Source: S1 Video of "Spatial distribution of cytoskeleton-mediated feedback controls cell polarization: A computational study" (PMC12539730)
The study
The authors mainly use computer models of a signalling network coupled to the cytoskeleton to ask how migrating cells set up a front and a rear. They compare the models with films of living Dictyostelium cells and neutrophil-like cells.

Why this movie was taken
It is one of three films of unstimulated Dictyostelium cells, sorted by mean circularity into polarized, intermediate and unpolarized groups; this one is from the polarized group (circularity below 0.25). The cells express GFP-RBD, which binds active Ras (RasGTP). For polarized cells, the methods describe starving in buffer with cAMP pulses for several hours before imaging. Confocal time-lapse, one panel, two cells. The coloured lines are cell tracks added with TrackMate in ImageJ, not fluorescence. The first frame is drawn in grey with magenta cell outlines and the last in green; the paper does not explain this difference. No clock or scale bar is visible in the frames supplied, and the frame interval is not stated.

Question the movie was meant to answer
How do cells of this shape group move over time, and how does their shape relate to their path?

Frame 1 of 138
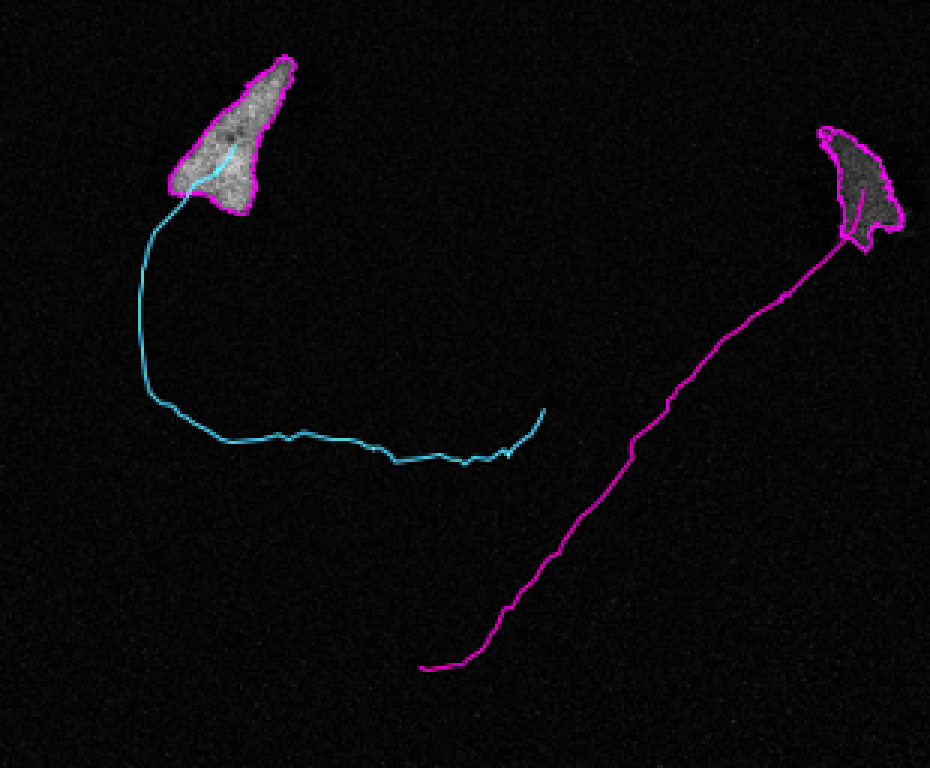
These are two Dictyostelium amoebae crawling without an imposed attractant. Their starvation and cAMP pulsing drive early development, which in other work makes cells elongated and stably polarized. In such cells, active Ras at the front promotes PI3K and Rac signalling and branched actin assembly that pushes the membrane out, while myosin II and cortical tension at the rear suppress new protrusions and pull the tail in. Feedback between signalling and cytoskeleton is thought to keep the front in place; the film tests whether that stability appears as a persistent path. GFP-RBD reports RasGTP by moving from cytosol to membrane, so its location matters more than its total brightness.

Both cells already have an axis: each has a narrow end and a broader, lobed end facing along its track. The whole track seems to be drawn in advance, with each cell at its start, so the broad end is probably the front and the narrow end the uropod-like rear. RBD is mostly diffuse in the cytosol, with small dark exclusions, probably vacuoles, in the brighter cell. No clear RasGTP crescent is resolved, though the outlines hide the membrane. The cells' unequal brightness probably reflects reporter expression. One route is nearly straight, the other curves widely, so polarity may permit gradual steering.

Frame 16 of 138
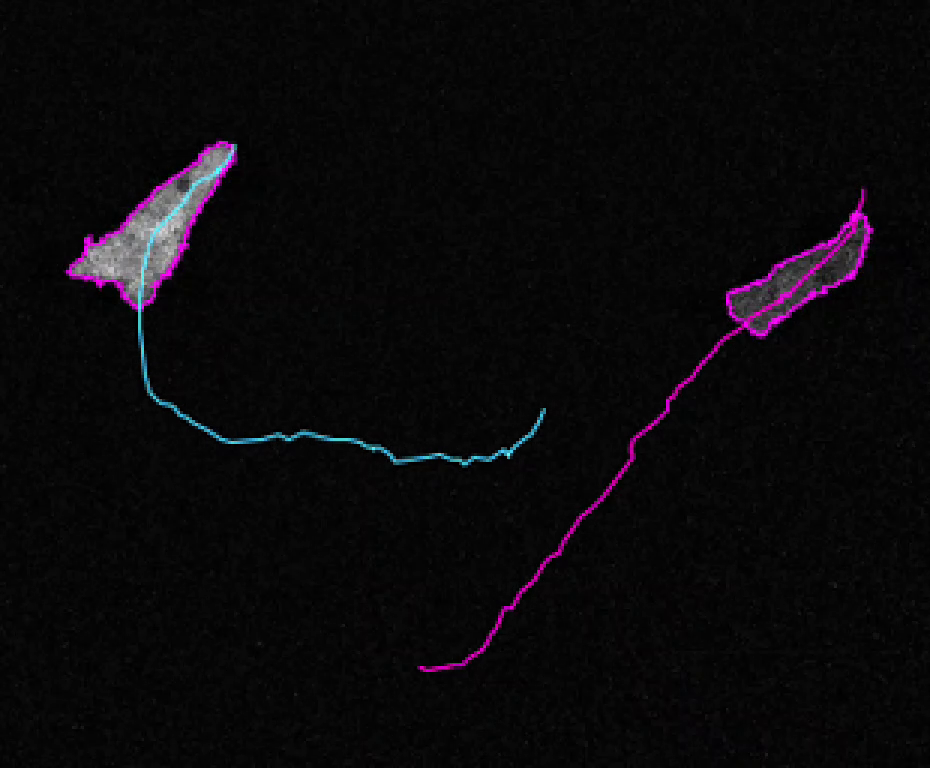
Both cells move forward by replacing protrusions at an established front while the rear is drawn in behind, so the broad end is indeed the leading edge. In the brighter cell, a dim protrusion pushes out ahead of the body while the cell's area in the confocal section shrinks by about a fifth; the protrusion then brightens and widens, the area more than recovers, and the front forks. The protrusion's early dimness could mean that it is packed with actin that leaves little room for cytosol. The lost and regained area makes it likelier that some cytoplasm was thin or lifted out of the section and then settled back, although cytosol flowing forward may also contribute. One fork lies on the coming track, so the other will probably lose out.

The fainter cell steers differently: it loses a side lobe, extends a new protrusion to one side and bends, then straightens into a rod along the new direction. Its tail follows the turn instead of becoming a second front. Front excitability with contractile suppression at the rear would explain this steering without repolarization, although neither actin nor myosin is labelled. RBD still shows no clear RasGTP crescent.

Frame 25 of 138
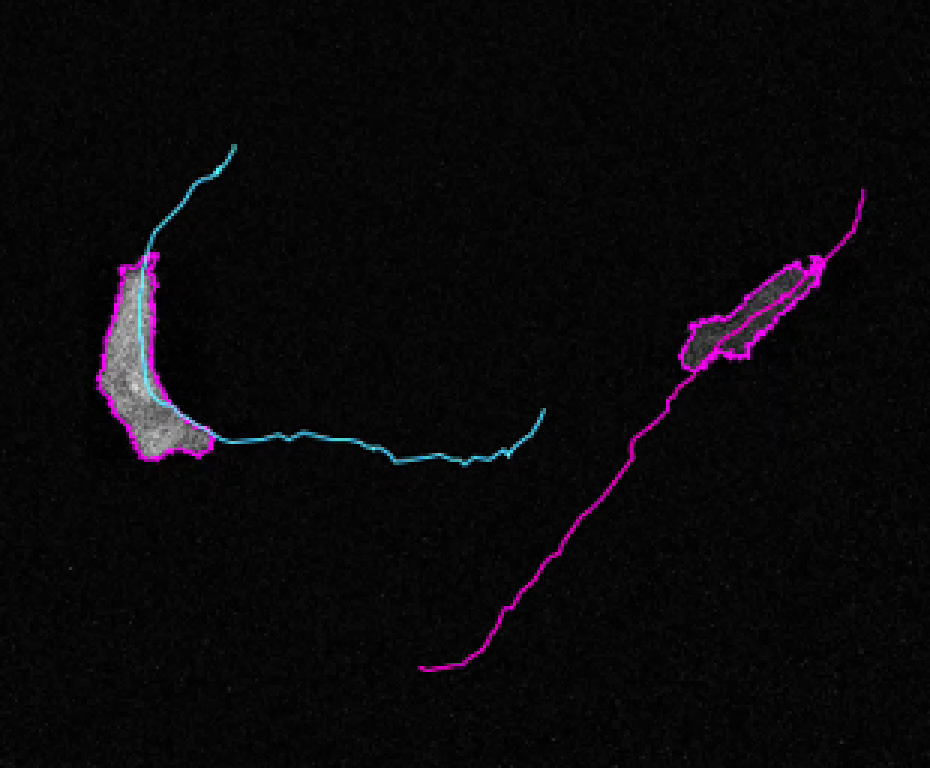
The brighter cell settles its forked front by competition, as expected. The losing branch thins to a spike, shrinks to a stub and is absorbed into the flank, while its sibling lengthens into a finger that fills with cytosol and becomes the new body axis. Competition for limited Ras, PI3K or actin machinery, or inhibition through membrane tension, could both produce this outcome; neither is measured here. The winning front then slows, bends sideways and puts out a dim lobe along the coming track, so the turn builds from successive biased protrusions. The old tail stays hooked at its former angle before being drawn in, showing that the rear follows the front with a delay.

The fainter cell separates these steps in time: its front stalls while the rear catches up and the body shortens, then a new protrusion lengthens it along nearly the same heading. Polarity therefore outlasts a pause in protrusion. RBD still shows no convincing RasGTP crescent, so Ras activity cannot be assigned to the winning branch.

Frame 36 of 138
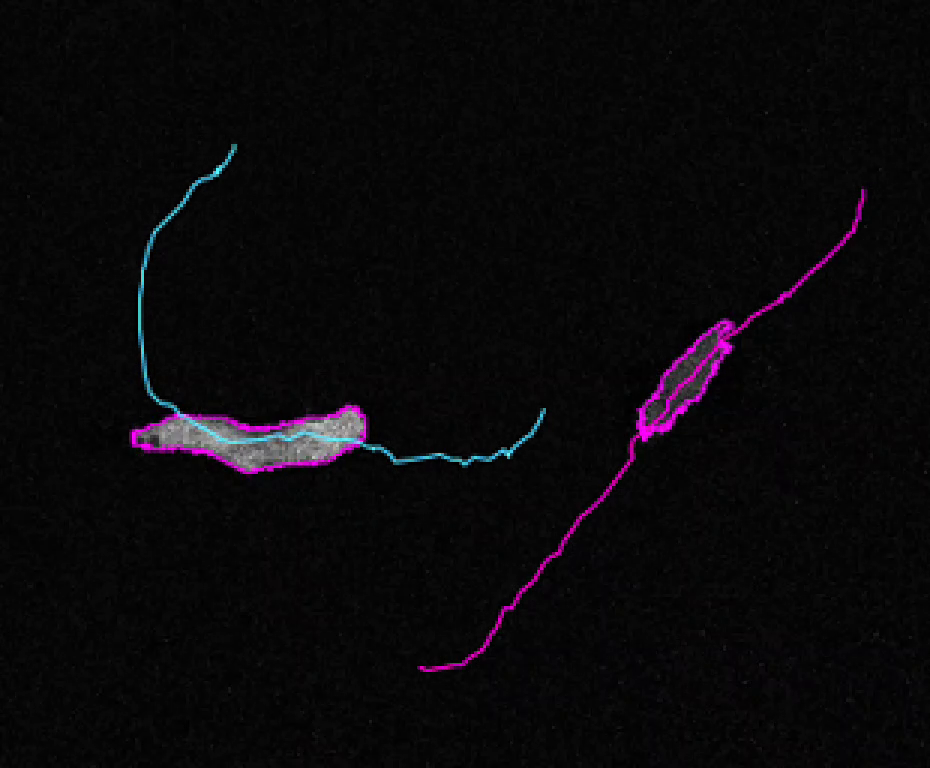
The brighter cell completes its sharp turn by keeping the same front and bringing the rear around behind it. The biased lobe elongates into the new body axis, leaving the cell L-shaped. Its advance then slows and the front widens while the tail narrows, draws in and swings into line. Rear myosin II contraction and cortical tension probably drive this delayed straightening.

A second push follows: a faint patch appears ahead of the stalled front, then a rounded lobe joined by a narrow neck, which soon fills and merges into the rod-like body. Thin or out-of-plane cytoplasm may exaggerate the neck. Rear contraction could help push cytosol into the lobe, but pressure is not measured. Dark exclusions, probably vacuoles, sit in the tail tip.

The fainter cell repeats its stall-and-catch-up cycle: it lengthens, its front nearly stops, and the rear closes in, shortening the cell without changing its heading. RBD remains diffuse, with no clear RasGTP crescent at either front.

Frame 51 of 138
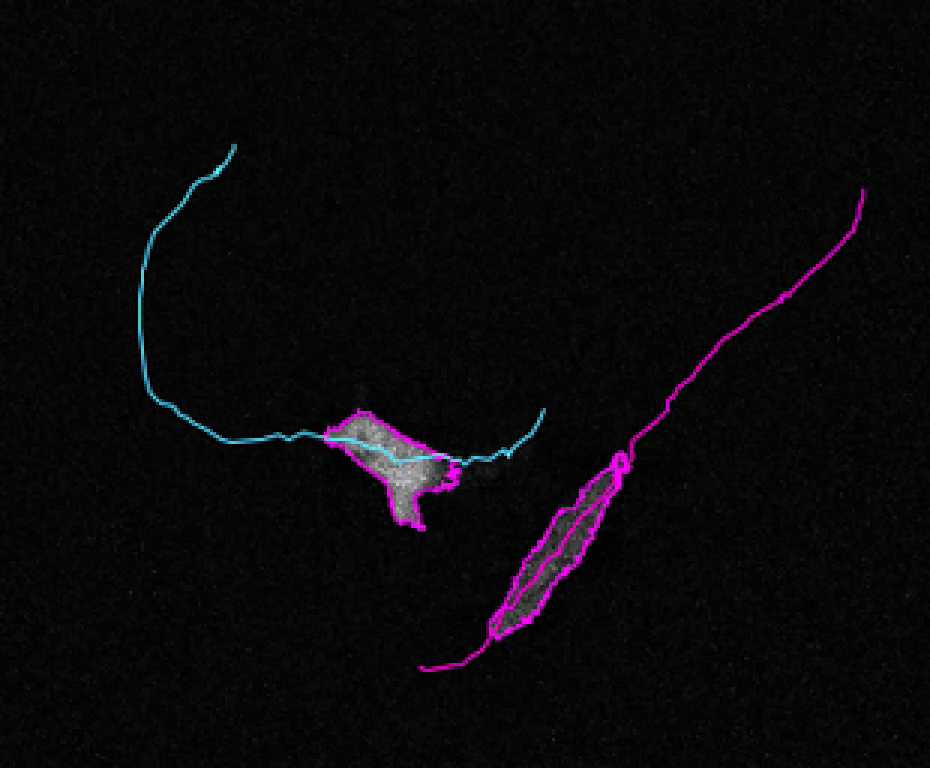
The brighter cell uncouples its front from its rear. Its front fans out, throws up a side point, then pushes obliquely and stalls. The tail keeps drawing in at a nearly steady pace, so the well-filled body shortens to little more than half its length, or about two-thirds if the dim front lobe is counted. The area in the section falls by over a third as well, so part of the cell has probably thickened or lifted out of focus. Rear retraction evidently does not need simultaneous front advance. The side point stays almost fixed on the substrate while the body slides past, ending near the rear: probably a failed protrusion still anchored by adhesion.

The stalled front then splits into a cytosol-filled side prong and a dim, ragged lobe along the coming track. Dense actin or thin, raised cytoplasm could explain the dimness. The side prong will probably lose, which would mean that reporter brightness does not predict the winner.

The fainter cell breaks its pause with a dim lobe ahead that soon fills. Sustained advance follows on the same heading, its front outrunning its rear and stretching it into a tapered rod. RBD still shows no clear RasGTP crescent.

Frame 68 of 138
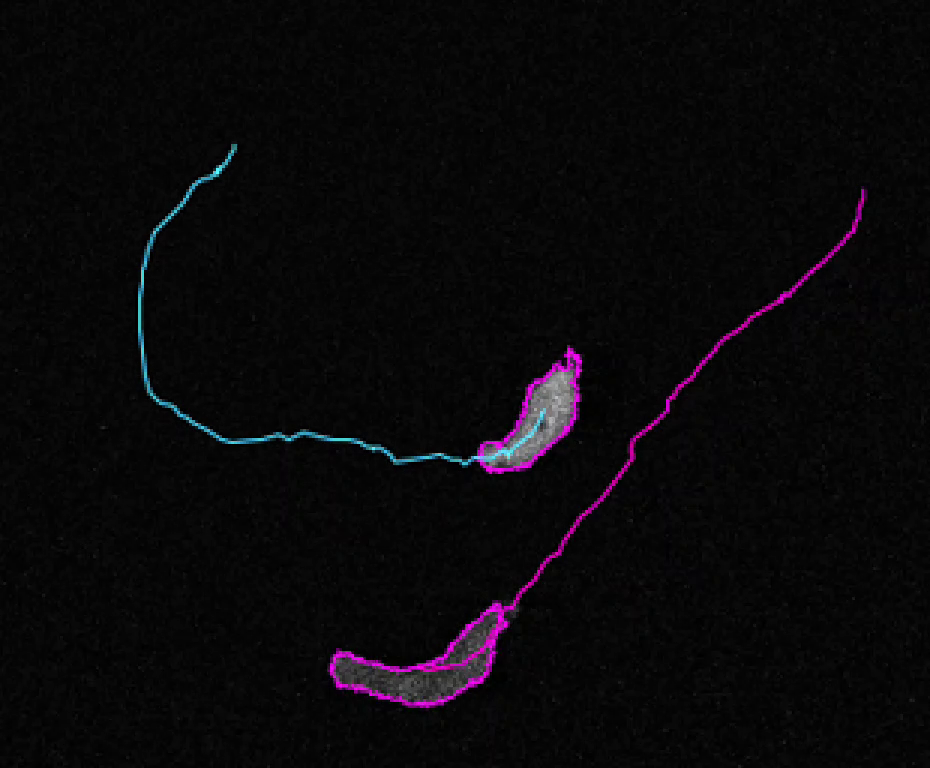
The brighter cell resolves its fork as predicted: the dim branch wins. It quickly appears as a long, cytosol-filled finger, while the brighter prong shrinks to a spike and is absorbed into the flank. The cell's area in the section jumps by about two-fifths within two frames, so much of this branch was probably already there, too thin or too high to be seen. Cytosolic reporter brightness therefore did not mark the winner. The front then stalls as the tail draws in, roughly halving the cell's length, before a dim, narrow protrusion pushes off in a steeper direction. Retraction here is not steady: as the prong disappears, the tail jumps about a quarter of the cell's length in two frames, then creeps. Adhesion release under rear myosin II contraction could explain this, though neither is labelled. The sectioned area falls by nearly half too, so the shortened cell is probably thicker or partly out of focus.

The fainter cell turns sharply after a long run. Its front stalls and spreads into a foot, which extends sideways. The winning arm elongates while the opposite corner is absorbed, leaving the cell bent with its tail still on the old heading. The brighter cell turned the same way, so polarity here permits steering without reversal.

RasGTP still forms no clear crescent. Both cells have nearly reached the ends of their drawn paths, so later frames may be a replay.

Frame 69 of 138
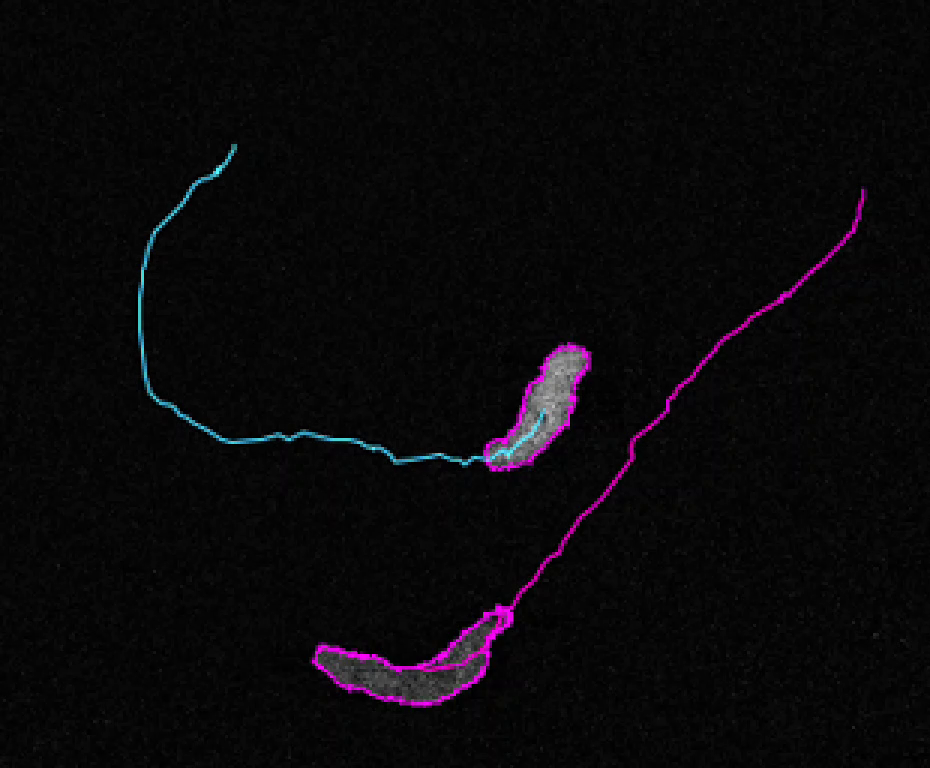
The brighter cell turns its new protrusion into a working front: the dim, narrow projection of the previous frame is now a rounded lobe, broad and filled with cytosol. Its tip is hardly farther out, so this step mainly widens and fills the front. Cytosol probably flows in as the first actin-rich or thin extension opens up, or the lobe thickens into the confocal section; actin and pressure are not measured. The tail draws in slightly, and the body becomes a more even rod along the steeper heading.

The fainter cell keeps extending its winning arm, which bends slightly further from the old course, while its tail stays almost fixed and the outer bend draws in a little. The apparent backward growth of the tail is the outline capturing faint cytoplasm already there. Front advance again precedes rear retraction, so the cell lengthens through its turn. RasGTP still forms no clear crescent at either front.

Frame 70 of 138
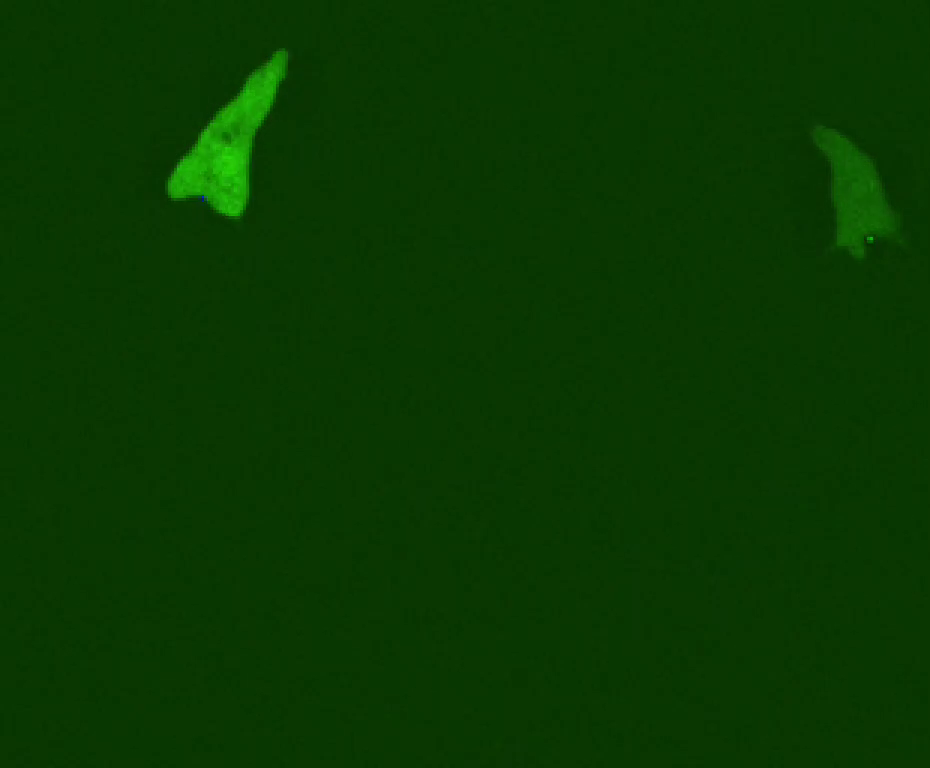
The cells have not jumped or reversed: the film has gone back to its start, as suspected. Both amoebae sit at the beginnings of their earlier tracks in their opening poses, so any change from the previous frame is not migration, and what follows probably repeats the same behaviour rather than adding evidence of persistence.

Without outlines, the starting polarity is easier to read. The brighter cell tapers to a rear and divides its broad front into two lobes, so protrusions already compete within one front; dark exclusions, probably vacuoles, lie mid-body. The fainter cell's ragged front carries dim, thin points at its corners, probably filopodia or thin lamellar edges with little cytosol.

RBD still fills the cytosol without a resolved RasGTP crescent, so the outlines were not the only reason none was seen. Small marks at both fronts suggest that the new tracks follow the leading edge, whereas the first set followed the cell centres.

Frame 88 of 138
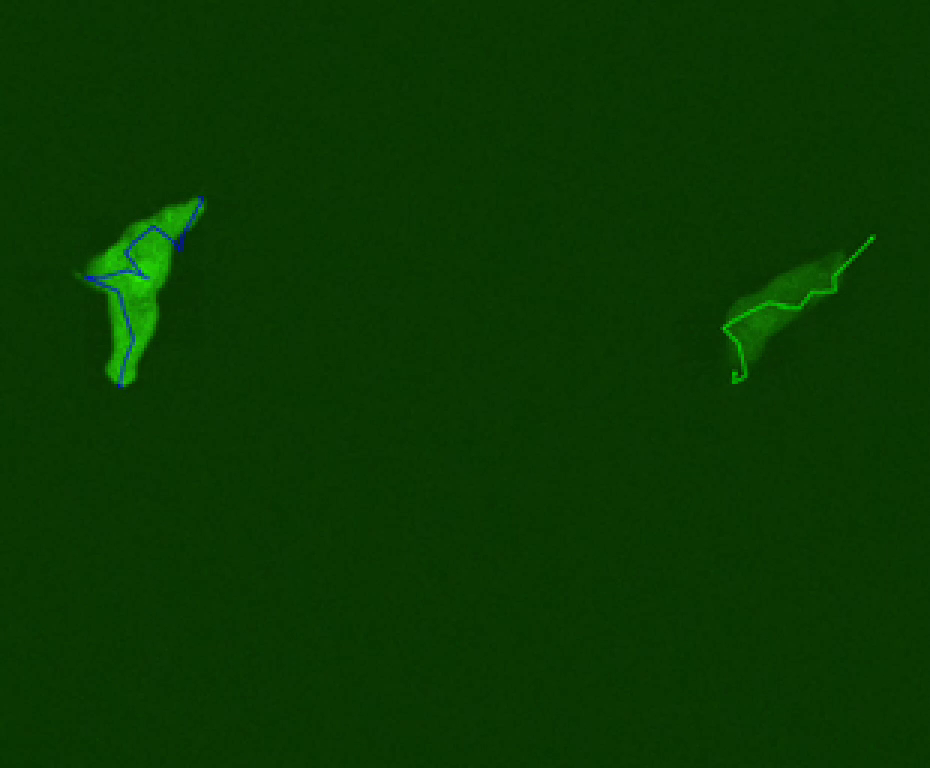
The replay separates erratic protrusion from steadier cell travel. Now that the tracks seem to follow the leading edge, as suspected, both zigzag, because each cell tries successive side-by-side protrusions at one persistent front. The brighter cell's tracked tip swings to one branch of its fork, then to the sibling that becomes the long finger; the loser remains as a spike on the flank. Its tail has meanwhile reached the place where its front began, so the body averages out these local choices. The fainter cell steps sideways, loses its old corner lobe, straightens and then probes in a new direction, where the track tip lies beyond its clearly visible cytosol.

Without the outlines, the brighter cell's first dim protrusion shows a brighter, ragged tip before it fills. This could be RasGTP-bound RBD, but thin folds entering the confocal section would look the same. No sustained RasGTP crescent appears. These are the earlier events again, so they are not independent evidence of persistence.

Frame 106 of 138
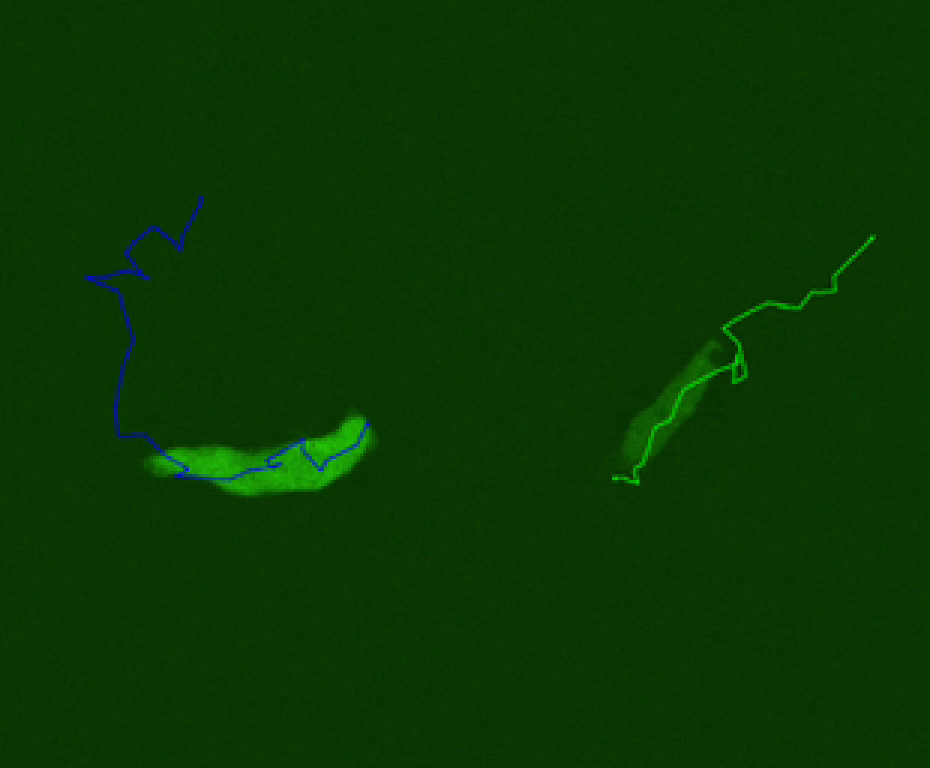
The brighter cell turns by reusing its front, and the replay shows how the turn begins. Its blunt tip forks into a forward corner and a side lobe; the lobe lengthens into the new axis while the corner becomes the outside of the bend. The rear swings into line later. A dim, ragged fringe then precedes the detached-looking lobe, which is already full of reporter while its neck is still dim. Cytosol must have passed through that neck, so it is probably thin or arched out of the section. The lobe soon fuses into the body and bends again, leaving the cell heading partly back toward its starting side: polarity persists even when heading does not.

The fainter cell's tip track loops back, suggesting an abandoned probe, before a neighbouring lobe restores nearly the old heading. Its front then slows as the tail draws in.

The brighter cell's tail shows a bright ring around a dark centre, probably cytosol around a vacuole rather than RasGTP; neither front holds a clear crescent.

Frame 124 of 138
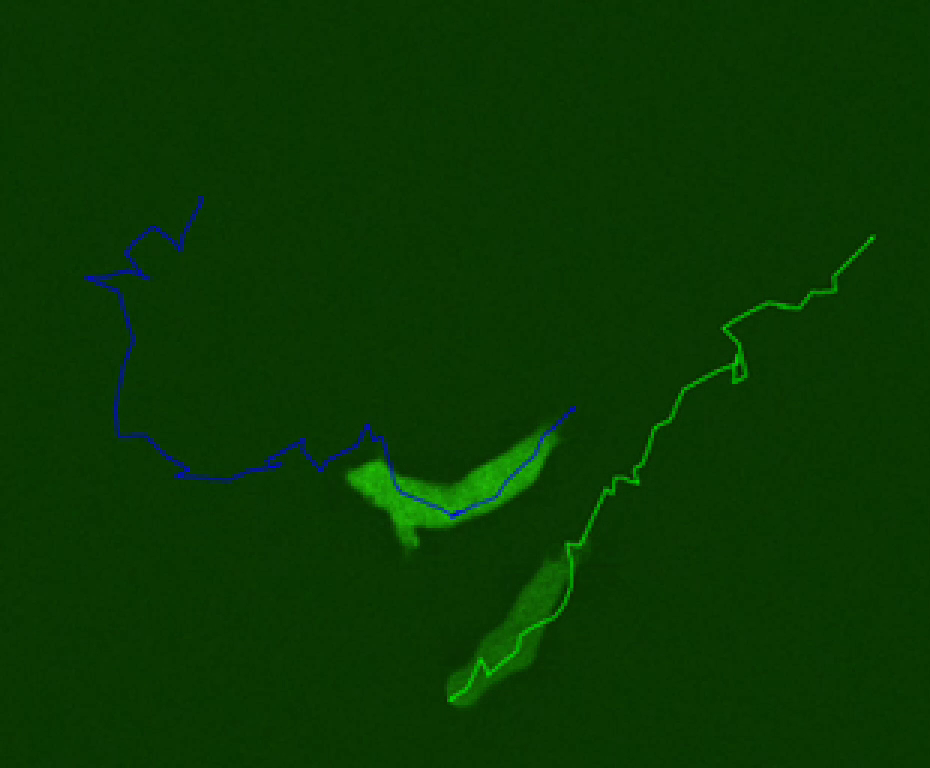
The brighter cell turns by building the winning branch while the losing one is still growing, which the replay shows better than the outlined version did. After its front fans out and swings obliquely, a faint fringe at the tip extends well ahead of the visible cytosol. Its far end then appears full of reporter while the bridge to the body stays dim, much like the earlier detached-looking lobe. While the fringe is dim, the cell's total reporter signal in the section drops by about two-fifths, then returns almost completely once the bridge brightens. Cytoplasm has therefore probably moved out of the focal section and back, so the branch may be arching over and settling down rather than simply filling. Only once that bridge brightens does the rival prong shorten. The winner probably suppresses its rival gradually, by drawing off cytosol or polarity components or by raising tension; none of these is measured. Meanwhile the tail keeps drawing in, until the failed side point lies at the rear.

The fainter cell pauses, surges and lengthens along its heading, then shortens slightly as its tail catches up; a waist now sets off a new front lobe. The brighter front passes close behind it without visible contact and turns away, so there is no sign of head-to-tail streaming. RasGTP still forms no clear crescent.

